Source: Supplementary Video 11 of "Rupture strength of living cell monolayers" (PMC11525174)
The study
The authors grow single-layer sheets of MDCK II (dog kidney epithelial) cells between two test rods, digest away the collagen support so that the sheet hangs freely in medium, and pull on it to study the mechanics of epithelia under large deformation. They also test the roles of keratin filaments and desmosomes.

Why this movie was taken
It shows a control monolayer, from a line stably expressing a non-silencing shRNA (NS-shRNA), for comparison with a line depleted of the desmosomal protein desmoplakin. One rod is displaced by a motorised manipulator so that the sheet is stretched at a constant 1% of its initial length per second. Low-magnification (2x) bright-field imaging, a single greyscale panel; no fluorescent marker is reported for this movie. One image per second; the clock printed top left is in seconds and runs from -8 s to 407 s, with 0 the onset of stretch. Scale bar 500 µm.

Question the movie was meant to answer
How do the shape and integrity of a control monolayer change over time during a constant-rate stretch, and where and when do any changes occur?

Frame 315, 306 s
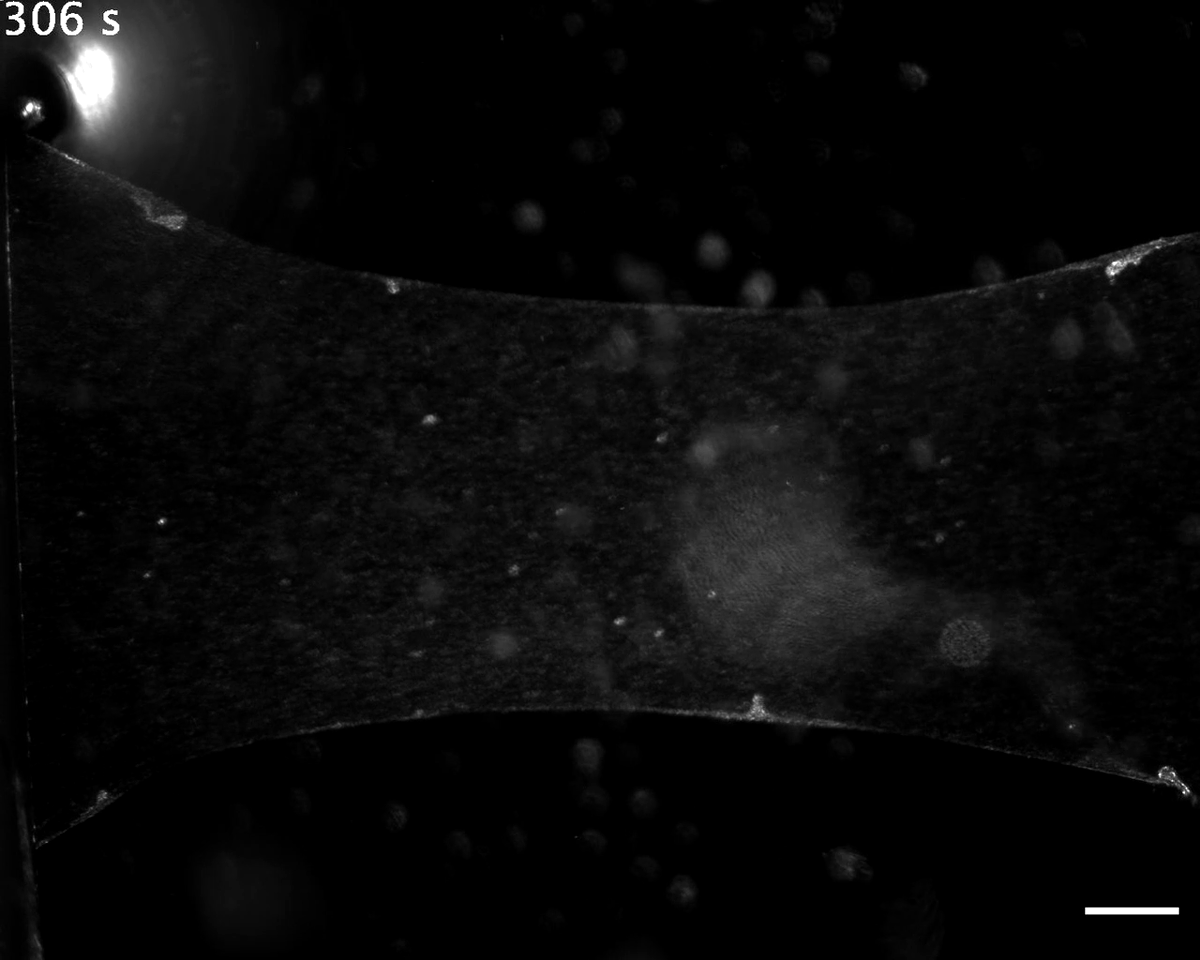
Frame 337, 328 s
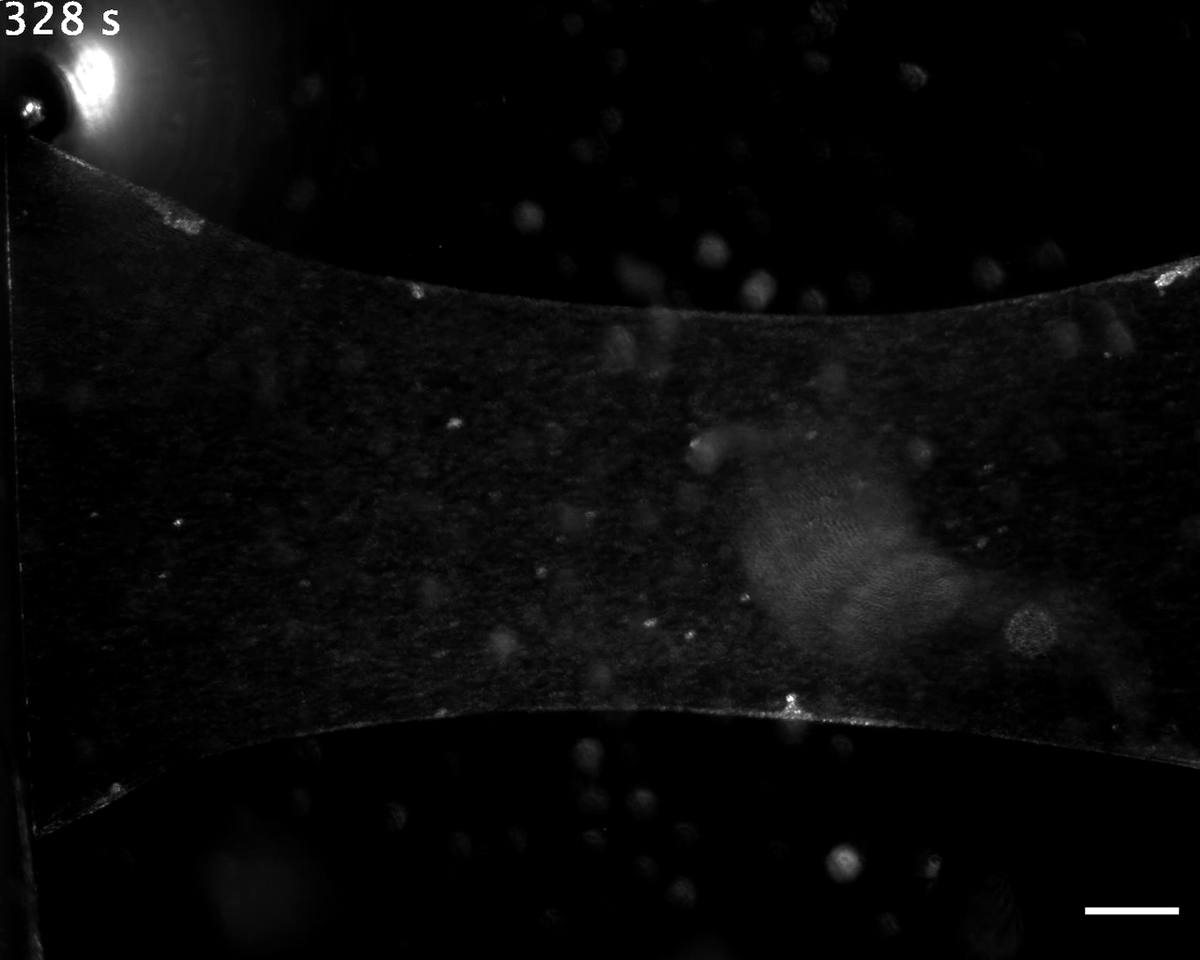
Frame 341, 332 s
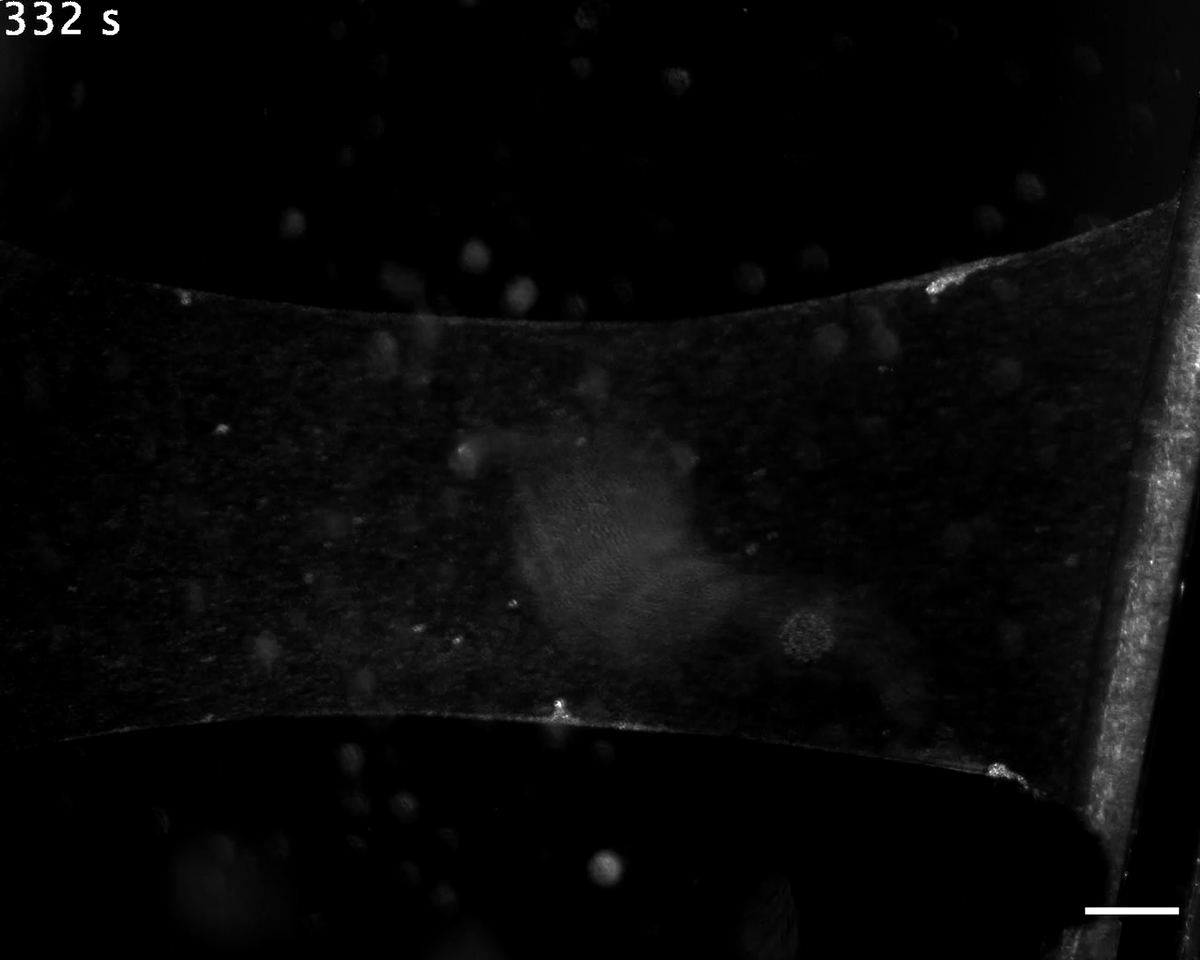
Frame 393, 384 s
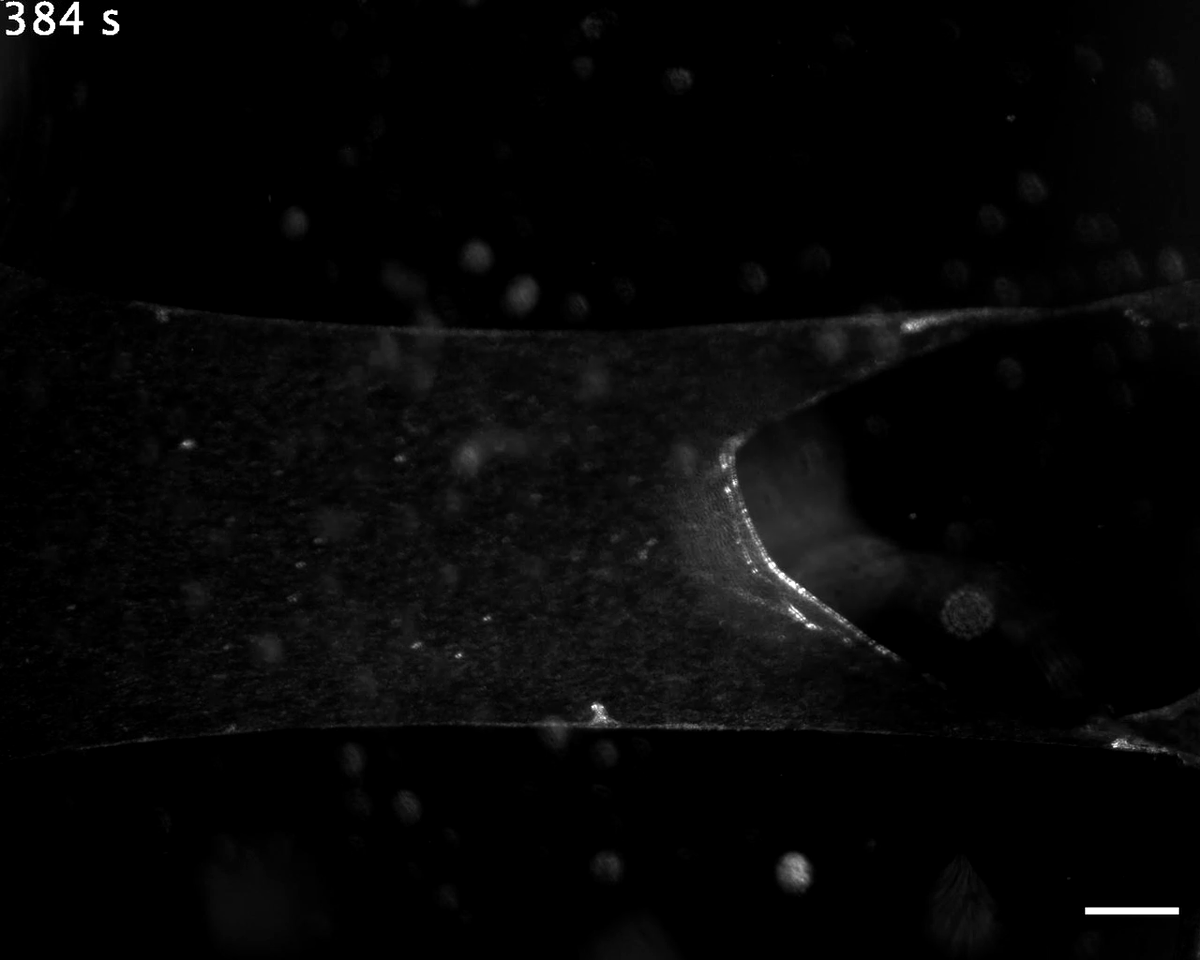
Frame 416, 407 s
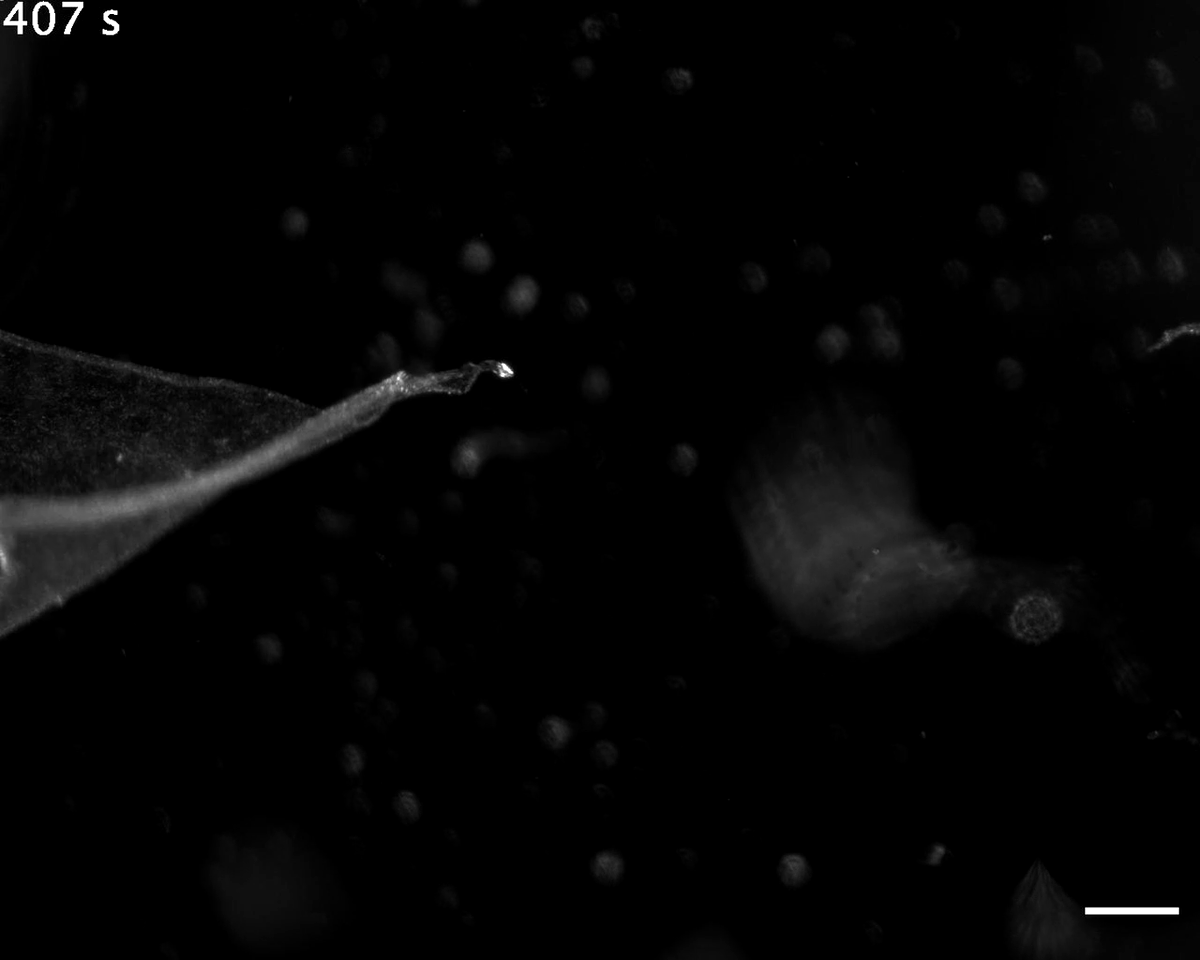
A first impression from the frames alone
The free margins outlast the interior and act like crack stoppers. Seen: the tear crosses most of the sheet in a few seconds but does not cut the free edges straight away. By 383-384 s its boundaries turn to run beside both edges, leaving strips that bridge toward the moving rod. The lower strip parts at 394-395 s and the upper at 404-405 s, while the rod is still being driven. Established knowledge: epithelial margins can carry actomyosin cables, and thick rims can arrest cracks. Inference: curled, thickened or cable-bearing edge cells may be tougher than interior cells. That would also explain why edge flaws were harmless for minutes while the fatal hole began inside.

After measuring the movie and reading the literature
Torn cell sheet briefly hangs by edge strips
After a hole opened inside one stretched cell sheet, strips along its two edges held for about 14 and 25 seconds, but in one strip the edge itself appeared to break first, and in two of two comparable films the hole soon cut through the nearer edge, so edges are not shown to stop cracks.

What could not be tested comes first. There is no image of actin, myosin, keratin or thickness at the margin, no force record for this sheet and no repeat NS-shRNA movie. The mechanism the first reader proposed, tough or cable-bearing margins, is untested. What can be checked is timing and comparison.

The strips are real. In this control sheet a hole appears at 378-379 s and spans most of the width by 382 s. The lower bridge parts between 394 and 395 s, the upper between 404 and 405 s. Landmarks move smoothly, so this is not a splice.

The two strips behave differently. The upper thins to roughly 30 µm and stays connected about 22 s more, which fits the reader's idea. In the lower, the bright rim appears to break at about 387 s: a bump forms, the signal falls to near background and the gap widens. Recoil waits seven more seconds, with only faint threads inward of the edge visible. That they bore the load is inferred. The lower side was being stretched about 1% per second after the hole against 0.28% before, though that span includes wide sheet.

Two of five other movies have an interior hole beside an edge. In both, the near margin was cut soon: within about 9-12 s in DMSO, and within 3 s of being 215 µm wide in latrunculin B. In both, the crack then slowed in mid-sheet, away from either margin, leaving a ligament that lasted 100 s or more. So slowing does not need a margin. In wild-type, desmoplakin-depleted and blebbistatin sheets the main tear came from a free edge.

Some results go against my reading. The upper strip outlived the DMSO near margin. Edge flaws here stayed harmless for some 200 s. The last ligaments elsewhere also contain a free margin, so they do not separate margin from geometry. The paper's 70% edge-first cracks (n=10) show where cracks start, not what stops them.

The paper already describes cracks that run and pause, shows a similar NS sheet with an interior hole and leaves in-plane propagation for future work. Figure 5, with NS tension curves, was not opened.

I judge ordinary last-ligament behaviour most likely (about 65%). A local effect of curling on the upper edge remains open (about 20%). The claim goes no wider than two strips in one sheet and two comparison holes.

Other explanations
1. Margins in general are tough or cable-bearing crack stoppers (about 12%). For: the upper strip persists, edge flaws were harmless for minutes. Against: near margins cut in 2 of 2 other movies; one of two rims here appears to fail before its bridge. Cable: untested in this movie; latrunculin B shows only that a ligament can last with F-actin perturbed.

2. Local thickening or curl on the upper edge (about 20%). For: that edge had curled near there since about 176 s, and the strip is bright and narrow. Against: brightness is not thickness; 1 strip only.

3. Strips survive only because they were unloaded. Against: the lower span lengthened 3-4 times faster after the hole. Not excluded: total force was not measured, the span is not pure strip, and the upper strip's strain could not be tracked.

4. Artefact (repeated frames, focus, stage shift): unlikely (about 3%). Landmarks move steadily at 1 s spacing, and the stage shift between clock 328 and 332 s is earlier.

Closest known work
Nearest: PMC11525174 (source; opened, passages and figures). Same assay; reports edge and bulk nucleation and stop-start propagation to full failure. Left as new here: only the timing of two edge strips, and the apparent early rim break in one of them.
PMC6377632 (opened, passages): collagenous membranes tolerate defects; same theme of soft sheets resisting tears, but matrix rather than a cell monolayer, and no margin effect in the passages read.
PMC10112930 (opened, passages): fly zasp52 mutants show deformations and epidermal ruptures where actomyosin cables normally lie; cables and tissue integrity, but not crack arrest at a free margin.
PMC6353629 (not opened; abstract): stretch induces multicellular actomyosin cables; a lead only.
Searches cover titles and abstracts of open papers, mostly returned materials science, and cannot show absence from print.

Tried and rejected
Template tracking of the upper-edge spot was dropped after frame 393 because it locked on to a stationary out-of-focus blob, so the upper strip's strain is unknown. Hole-area segmentation was not attempted (a bright reflection lies behind the hole); column widths and rim-signal bins were used. Frame-difference peaks were not specific enough to time ruptures. The edge-first statistic was considered as a refutation and set aside: it measures nucleation, not arrest. Videos 2-5, 8, 10, 13 and 14 were not opened (limit of five).

